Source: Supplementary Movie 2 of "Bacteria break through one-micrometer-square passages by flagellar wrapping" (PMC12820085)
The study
The authors examine how the bacterium Caballeronia insecticola, a gut symbiont with polar flagella, moves in very confined spaces. In its host, the bean bug Riptortus pedestris, it must cross a passage about 1 µm wide, the constricted region (CR), to reach the symbiotic organ (M4). They use dissected guts, microfluidic channels, simulations and mutants.

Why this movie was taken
To see flagella directly inside the host. Wild-type cells were labelled with a fluorescent amine-reactive dye, which stains both cell body and flagellar filaments (greyscale, brighter means more dye), and fed to second instar nymphs. The midgut was dissected 2 h after feeding and filmed by high-speed fluorescence microscopy in the CR-M4B region. Single panel, 26.0 µm × 19.5 µm; M4 lies towards the upper right. The printed clock runs from 0.000 to 1.495 (seconds), about 5 ms per frame. Yellow arrows in the first frame mark cells the authors single out.

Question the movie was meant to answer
How are the flagellar filaments arranged relative to the cell body in the gut passage, and how do the cells move, if at all?

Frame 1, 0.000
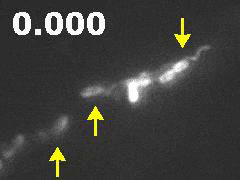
Caballeronia insecticola cells are lined up almost single file along the gut route toward M4, as expected in a passage scarcely wider than a bacterium. Each cell is a rod driven by polar flagella: ion-powered motors at the pole turn stiff helical filaments, and the helix converts rotation into thrust. In open fluid, filaments trailing from the rear pole push the body. In this and some other polar flagellates, filaments are also known to fold back and coil around the body, so that the cell moves like a screw (in Pseudomonas putida, PMC5711944). In a narrow lumen that could let the helix work against the thin fluid layer beside the wall, and the movie can test whether this arrangement occurs inside the host.

At this instant, the arrowed cell nearest M4 has at least one filament, or a bundle, extended beyond its M4-facing pole as a wavy strand about 3 µm long, so this part is not wrapped. Its body stains unevenly, which could reflect coiled filaments, a division site or two abutting cells. The middle arrowed cell has a fainter extension, also on its M4 side; a still fainter strand lies behind the third cell, toward the next cell in the file. One very bright cell lies across the file, perhaps lodged or in a wider pocket. A single frame cannot show which cells are swimming or how their motors turn.

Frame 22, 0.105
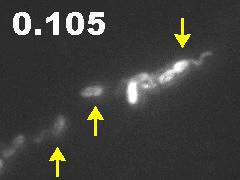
The middle arrowed cell appears to fold its filament back onto its body. Its faint M4-side extension shortens to a stub at the pole by 0.02-0.05; the stub then runs on continuously as a bright patch that crosses the pole and moves about 1 µm rearward along one flank by 0.105, while the body stays put. Loss of focus would dim the filament where it stood; a patch passing from extension to flank favours wrapping, which in Pseudomonas putida starts with a sharp bend at the filament base (PMC5711944). No complete coil is resolved.

The cells gain no ground. The arrowed bodies shift by no more than a few tenths of a micrometre in about 0.1 s, whereas a bacterium swimming freely at 20 µm/s would cover about 2 µm. The leading cell's M4-facing filament changes the position of its bends quickly between about 0.015 and 0.040, then holds nearly one shape from 0.060. A helix turning steadily and fast would not stay sharp and unchanged from one 5 ms frame to the next, so its rotation is probably slow or stalled here.

Beside the very bright cell, curved strands rearrange into a loop, showing that filaments can bend sharply in this crowded lumen.

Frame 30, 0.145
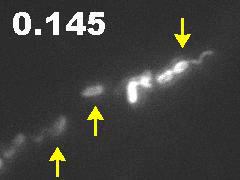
The most active filaments in this interval are those beside the very bright cell, while the cell bodies remain almost in place. The open loop there first flattens into two roughly parallel strands reaching toward the leading cell (by 0.120), then, from about 0.125 to 0.140, gathers into a compact bright knot against the bright cell's end. Filaments drawn together by rotation could do this, although a strongly stained small body turning into focus would look similar, and which cell owns the strands is unclear.

The leading cell keeps its M4-facing helix extended, and the bends hardly shift. The middle cell shows no extension; the bright patch that crossed its M4 pole travels a little further rearward along the flank, to about mid-body, and fades, while the cell tilts by a few degrees. Filament moving along the body would do this, but one pass is too little to call rotation. A faint wavy strand lies between the third arrowed cell and the one behind, probably a filament from either. So neighbouring cells hold different arrangements, and moving filaments do not yet mean net progress.

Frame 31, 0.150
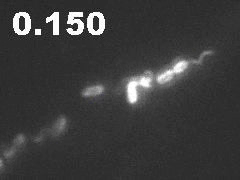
The cells hold their positions over this single 5 ms step. That says little about propulsion, since even a free swimmer at 20 µm/s would advance only about 0.1 µm, whereas a flagellum turning at an assumed 100 Hz would make half a turn. Filament shape is therefore the more informative signal here.

Beside the very bright cell, the compact knot now has a small, faint loop on one side where the signal was diffuse before. This modestly favours filament as at least part of the knot, although a stained cell body could still lie beneath it. The leading cell's M4-facing filament remains extended, with almost the same bends, so it has not wrapped. The wavy strand behind the third arrowed cell is slightly clearer and seems to reach that cell's rear, making it the likelier owner, but one frame of improved focus could give the same impression. The middle cell still shows no extension and no resolvable coil.

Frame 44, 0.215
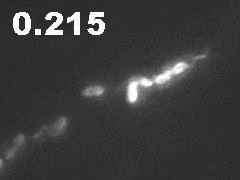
The middle cell now shows the moving pattern expected of a wrapped, rotating filament. Bright bands start near its M4 pole and run rearward over the front half of the body, one about every 0.05 s, while the outline stays put apart from a rocking of a few degrees at the same beat. Rocking alone would not make bands travel along the body. A helical wave running rearward should push the cell toward M4, yet the body does not advance, so drag or obstruction probably balances the thrust. The coil's full outline is not resolved.

A filament loop also travels along the file. Beside the compact knot, it shifts about 0.7 µm toward the leading cell between 0.150 and 0.180, reaches that cell's rear, and by 0.195 is no longer distinct from the body. A wave running along a rotating filament could produce this, as could filament drawn onto the leading body; loss of focus could also hide it. The knot persists as a short, dense segment, so a stained cell body or tight bundle probably underlies it.

The leading cell's M4-facing filament stays unwrapped but switches from a marked wave to a shallower, shorter-looking strand between about 0.160 and 0.185, probably through rotation or tilt. The strand behind the third cell persists: it could be rooted at that pole or be the free tip of a filament wrapped along the body.

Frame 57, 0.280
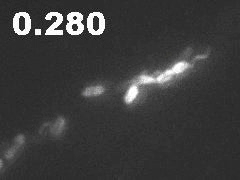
The very bright cell pivots in place by roughly 25° toward the axis of the file, mostly by 0.250, then holds. Its neighbours do not turn, so gut movement is an unlikely cause; torque from its own flagella or a push from adjacent filaments is more plausible. A rod about 2 µm long that can turn this way must lie in a locally wider or yielding part of the lumen.

The middle cell keeps beating. Bands continue to run rearward from its M4 pole at about 20 per second, and the body rocks by about 2° in step, as a counter-turning cell inside a wrapped filament would. It still does not advance.

The dense segment beside the bright cell loosens into a longer, uneven strand reaching the leading cell's rear; a bundle would look like this, as would a short cell with filaments lying over it. From 0.235 a strand lies along the leading cell's flank, and a second, faint one emerges past its M4-facing pole and persists. Filaments therefore run alongside this body, but parallel strands are not proof of wrapping, and their owner is uncertain.

The third cell's rear strand draws into a hook close to the body, through bending, rotation or early fold-back. No cell makes clear progress toward M4.

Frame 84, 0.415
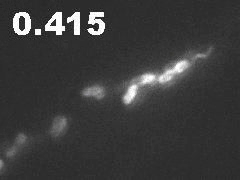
The third arrowed cell appears to finish folding its rear filament onto its body. The hook shortens through 0.350 and is gone by 0.370, while a bright patch moves from the rear pole past mid-body along one flank and the body gains roughly a fifth in dye signal as the gap behind it dims. Filament gathered onto the body explains that gain; simple loss of focus would not. No coil is resolved, and the cell barely moves.

The middle cell's regular beat stops after about 0.310. Its M4-facing end then swells to one side from 0.370 and stays club-shaped. A rigid bacterial wall would not bulge this fast, so the wrapped filament has probably slowed or stalled and is bunching loosely at that pole.

The leading cell's M4-facing helix stays extended in nearly one shape for most of this interval and, by 0.415, reads as one clear wave; the flank strand and body texture keep changing. The second strand is no longer separate, so it has joined that helix or left focus.

The dense segment behind the leader is again compact and rod-like, which favours a short cell with filaments around it. The very bright cell rocks slightly and returns. No cell advances clearly toward M4.

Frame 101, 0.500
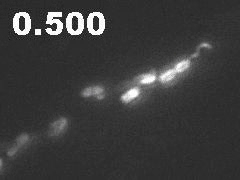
The leading cell keeps its M4-facing helix extended without clearly gaining ground. The filament changes only a little from frame to frame through 0.460, then its outer part bends over by 0.500, shifting a crest away from the pole. An outward-travelling wave on a rotating helix would do this. Because the helix is sharp and nearly identical in consecutive 5 ms frames before that, whole hidden turns are unlikely: the motor was probably slow or stalled, then moved.

The very bright cell pivots another 35° or so toward the file axis, mostly between 0.435 and 0.470, then holds. Its M4-facing end comes away from the dense segment, which blurs and re-forms as a separate rod with faint strands beside it. This supports the short-cell reading; the two cells now lie obliquely overlapping, so the lumen here is probably wider than one cell. Flagellar torque or release of filament contact could drive the pivot.

On the middle cell, the swelling resolves into a small side lobe at the M4-facing end by 0.485, favouring bunched or looped filament over tilt, and no bands run along its body, so its filament is not visibly turning. The third cell shows oblique streaks and no clear strand at its rear pole, consistent with wrapping, though no full coil is resolved. The rod behind it edges about 0.3 µm toward M4.

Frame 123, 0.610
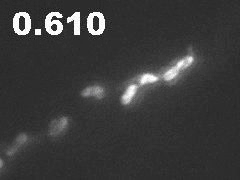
The leading cell now seems to fold back the helix that has been extended ahead of it throughout. The filament keeps its hooked shape through 0.535, then its outer bend dims and draws in from 0.555. By 0.590 a shorter strand stands up at the pole, and by 0.610 only a faint sideways stub remains. In Pseudomonas putida, a pulling bundle starts to wrap with a strong bend close to the pole, and the same pole then keeps leading (PMC5711944), so the sharp bend here fits that transition. Dimming means part of the filament could instead have left focus. Meanwhile both ends of the body shift about 0.5 µm toward M4, mostly after 0.555. Thrust may therefore change as the filament retracts, though a push from behind is possible and 0.1 s is too short to establish sustained swimming.

The very bright cell swings away from the file axis by 0.535-0.555, then partly back, so its earlier pivot was reversible rocking rather than steady alignment. The middle cell's side lobe merges into its outline by 0.610, consistent with loose filament being drawn against the body.

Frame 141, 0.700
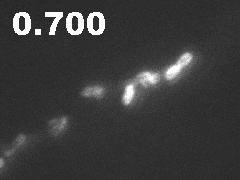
The leading cell completes the retraction of its M4-facing filament: the sideways stub shrinks through 0.640, is gone by 0.655, and nothing re-extends. This persistence, after stepwise shortening at the pole, favours fold-back onto the body over brief focus loss. By 0.700 the body's M4-facing half shows bright edges around a dimmer centre, which could be filament along both flanks, but an envelope stained by the dye and focused at mid-depth would look similar. The cell keeps the ground it has just gained: its front pole holds while its rear closes up by about 0.2 µm.

The short dense cell behind it changes from a compact rod at 0.655 to an uneven, looped mass by 0.700, probably as filaments loosen around it. The very bright cell pivots about 20° away from the file axis, mostly after 0.650, continuing its rocking. The third cell's oblique streaks separate into a V, suggesting filaments still rearranging against its body. The rod behind it slips back most of the 0.3 µm it had advanced, so displacement in this file can be reversible.

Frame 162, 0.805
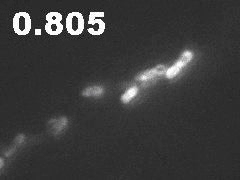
The short cell behind the leader now seems to send filament out toward M4 while its own body stays in place. Its looped mass opens into a small ring at the M4-facing end by 0.750. From 0.770 to 0.805 the ring stretches out to the leader's rear, lengthening the whole structure from about 2.3 to 3.3 µm. A walled cell cannot grow that fast, so filament is probably unwinding or sliding past the pole, although a tilted cell levelling into focus could add apparent length. The crossing strands look like a coil in projection, but a coil around the body is not proven.

The very bright cell pivots about 30° back toward the file axis, mostly between 0.735 and 0.755, as this rearrangement begins; contact between its pole and those filaments could link the two.

The leader extends no new filament and its waist fills in, consistent with filaments held along the body; its M4-facing pole edges forward by about 0.2 µm after 0.750. The middle cell's uneven M4-facing end smooths into an oval, while the third keeps its V-shaped streaks.

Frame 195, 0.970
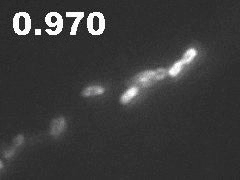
The leader is advancing steadily toward M4 with no filament extended in front. Over this interval its front pole gains about 0.5 µm and its rear about 0.4 µm, near 2.5-3 µm/s, too slow for free swimming but without the pauses expected of random jostling. Wrapped filaments screwing the cell forward fit, but a push from the filament touching its rear is possible too. Its waist reopens, sharply by 0.970. Crossing filaments, a division site or two abutting cells could all give that shape, so it does not establish wrapping.

The middle cell starts beating again from about 0.855, once its M4-facing end is smooth. Bright bands run rearward from that pole at about 22 per second and roughly 2 µm apart, close to the 2.1 µm pitch of wrapped bundles in Pseudomonas putida (PMC5711944). This is good evidence for a rotating wrapped filament, yet the cell gains nothing, so rotation alone does not ensure advance here.

The short cell keeps a small filament ring at its M4-facing pole, which stretches into an open loop by 0.970. A helix crossing itself in projection would look like this. The very bright cell turns only slightly.

The third cell's V closes into a streaked oval by 0.890, consistent with loose filament settling against it. A faint strand still spans the gap behind, probably from the trailing cell.

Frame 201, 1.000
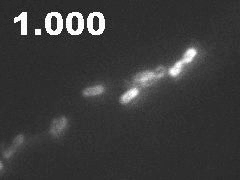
The middle cell goes on turning a filament around its body without moving. Over these 30 ms, less than one beat, the bright band at its M4-facing end shifts rearward and the end dims after 0.980, as expected while a wrapped helix rotates at roughly 22 turns per second. A slight roll of the cell at the same beat contributes to the look, and no complete coil is resolved.

The short cell behind the leader reshapes its M4-facing filament while its body stays in place. The open loop closes to a single thin strand by 0.975-0.980, stays narrow to about 0.990, and reopens by 0.995-1.000. A rotating helix or crossing filaments, seen from a changing angle, would do this. It is one brief flip in a ring that had otherwise lasted since about 0.80, so it gives no rotation rate.

The leader holds its sharp waist and extends no front helix. At its recent pace it would move less than 0.1 µm here, so its near-stillness does not show that it has paused.

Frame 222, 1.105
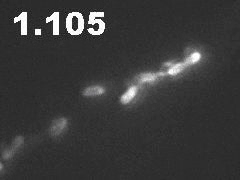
The leader's long period of tucked-in filaments seems to be loosening. By 1.105 a faint curved strand stands off the flank near its M4-facing pole, and another lies beside its rear half. Its front pole gains a further 0.2 µm by about 1.050, then its steady advance ends. At the same time its two bright lobes swing about 10-15° toward the file axis and move apart by roughly 0.3 µm, mostly after 1.050. A rigid rod could not stretch this fast, so filament sliding along the body, tilt, or two abutting cells must contribute. The rear does not follow toward M4, so this separation is not a swimming step.

The short cell's filament shows a clear ring at its M4-facing end at 1.020-1.035. The ring then meets the leader's rear by 1.070 and opens into a thin bridge plus the flank strand. Filament from one cell probably overlaps the next, making ownership of that strand uncertain.

The very bright cell rocks about 10-15° away from the file axis. The middle cell stays put while bands keep running rearward along it at about 22 per second, so its wrapped filament is still turning without moving the body.

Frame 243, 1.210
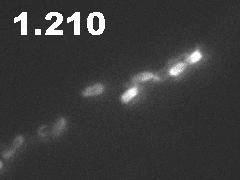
The third arrowed cell appears to release filament at its rear. A faint strand touches that pole at 1.140, then a ring about 1 µm wide opens against it by 1.160. By 1.210 the ring has become a C-shaped hook shifted roughly 0.7 µm away, while the body barely moves. The body loses about a fifth of its dye signal as signal in the gap behind it doubles, so the filament comes from this cell, probably by unwrapping. In Pseudomonas putida, unwrapping begins with just such a loop opening near the filament base (PMC5711944), though a wave travelling outward would also fit.

The middle cell's beat stops at about 1.150: bands no longer run along its body, and no filament appears outside it. Its wrapped filament has therefore probably stalled rather than unwound.

The leader's flank strands fade, so the loosening at 1.105 did not develop further. Its two lobes now look like separate rods with a dark gap between them, favouring two abutting cells or a dividing pair over crossed filaments at the waist. The filament bridge from the short cell is lost by about 1.160, leaving a tapered, bent tip.

The very bright and middle cells each pivot about 10°, but no cell clearly advances toward M4.

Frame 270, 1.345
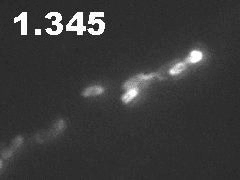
The short cell behind the leader now appears to unwind a helix toward M4 and back away from it. Its bent tip becomes a zigzag strand by 1.255 and reaches the leader's rear as a thin wave by 1.280. The body then broadens and slides about 1 µm away from M4 along the very bright cell, mostly after 1.280. An extended helix pushing from the M4-facing pole would drive a cell backward, so this fits unwrapped, reverse swimming, although the blurred body could also be tilting or unmasking a second cell. The very bright cell holds its position, so the whole file is not being carried back.

The leader's two lobes change independently. The front one develops a side horn at 1.280–1.300, then becomes a compact round spot, as a rod tipping toward end-on would, while the rear one becomes a bright-rimmed oval. This strengthens the two-cell reading.

The third cell's hook fades by 1.255, but a faint strand continuous with its rear by 1.345 supports its ownership. The middle cell stays put, with no coil resolved.

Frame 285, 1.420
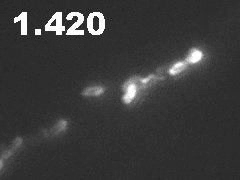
The short cell keeps a helical filament extended toward M4, but its body no longer slides backward. The strand is a clear wave reaching the leader's rear at 1.360-1.370, straightens at 1.380, is wavy again by 1.395, then broadens into a forked zigzag whose brightest segment stands apart from the body by 1.420. Rotation of one or more filaments fits this alternation, though focus changes could contribute. The stalled body means the earlier slide was at most a brief reverse step; contact with the very bright cell may be blocking it.

The very bright cell swings about 20-25° away from the file axis, mostly after 1.395, as the strand is reshaping, so torque or contact between these overlapping cells could link the two.

The leading pair keeps its place, the front one still compact. The third cell's rear strand weakens from a small loop to a faint trace, through retraction or focus loss. The middle cell's M4-facing end is brighter again, but bands do not run along it in a regular beat, so a filament is probably still gathered there without steady rotation.

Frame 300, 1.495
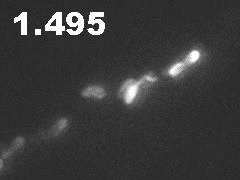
The short cell's slide resumes a little: its dim body rounds up along the very bright cell's flank while the helix ahead draws back from the leader. The strand reaches the leader's rear as a zigzag at 1.445, straightens by 1.460-1.470, and by 1.495 is a short kinked piece ending about 1.5 µm away. Rotation explains the alternation; partial fold-back or focus loss could explain the shortening. The strand now joins the very bright cell's M4-facing pole, so that cell may own it, and its assignment to the short cell is less secure.

The middle cell turns bean-shaped by 1.460 and stays so, again without bands running along it, probably through loose filament bunching beside a rigid body, or tilt. The third cell's rear strand reappears as a hook at 1.430 and a zigzag at 1.445 before fading, so its filament is still moving. The front leader elongates again, consistent with reversible tipping.

Over 1.5 s, filaments extended, folded back and re-emerged. The leader alone made a sustained advance, after its front filament retracted, and has since stopped. The middle cell gave the best evidence for wrapping, two spells of bands running rearward, yet stayed where it was.

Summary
Caballeronia insecticola cells sit in a narrow file toward M4, and their polar flagella repeatedly change arrangement. The middle cell's M4-side extension runs back onto its body by about 0.100. Bands then travel rearward along its front half, about 21 per second and 2 µm apart, until about 0.31. They stop while a loose lobe sits at the pole, and return from about 0.855 to 1.150. The leader's M4-facing helix stays extended, often nearly unchanging, until it retracts between 0.555 and 0.655. The third cell's rear strand folds onto its body by 0.370 and is released as a ring from 1.160. Between leader and middle cell, a short cell and a very bright rod show loops, rings and zigzags; the rod rocks reversibly by tens of degrees.

The leader, probably two abutting cells, advances 1.3-1.6 µm at about 2.5 µm/s between 0.500 and 1.050, then stops. The middle and third cells gain nothing measurable; the rod behind them edges forward about 0.3 µm and slips back. A dim body near the bright rod seems to slide backward after 1.280.

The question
Largely answered. Two arrangements are visible. Extended: the leader's helix ahead of it, as the authors describe for cells entering the passage, and strands from the short cell or bright rod. Wrapped: best supported in the middle cell, where filament passes onto the body and a wave then runs along it. The wave spacing is close to the 2.1 µm pitch of wrapped bundles in Pseudomonas putida, though its beat is slower than the 50 Hz estimated there (PMC5711944). The third cell's body brightens as its strand disappears and dims when it returns, which also supports wrapping. The leader after 0.655 is likely wrapped, but no wave is resolved on it. The authors' legend names the arrowed cells as wrapping. No frame shows a complete coil.

Movement is mostly working in place, with one sustained slow advance. A rearward wave should push toward M4, yet the middle cell stays put, so wrapping is not sufficient for advance here, and the movie does not prove that it drives the leader.

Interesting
First, the leader advances as and after its front helix retracts. Retraction may permit wrapped propulsion with the same pole leading, although a push from behind is possible. Confidence is low to moderate, from one example. In the study's microchannel movie a cell with banded filaments on its body advances steadily at roughly 8 µm/s, so the gut probably adds drag or crowding. Tracking many cells while scoring filament state, including mutants defective in wrapping, would test it.

Second, the middle cell's beat switches on and off within tenths of a second, and the leader's helix holds a sharp shape for long stretches. Motors probably stall or pause in this tight space. Confidence is moderate for the stopping, low for the cause; faster imaging with free and confined cells compared would test it.

Third, a filament ring stays at the short cell's pole for about 0.2 s. It may be incomplete wrapping: the authors' simulations include a ring outcome when the hook is stiff. Crossing helices in projection could look alike, and filaments here overlap neighbouring cells, so ownership is uncertain. Two dye colours and three-dimensional imaging would settle it.

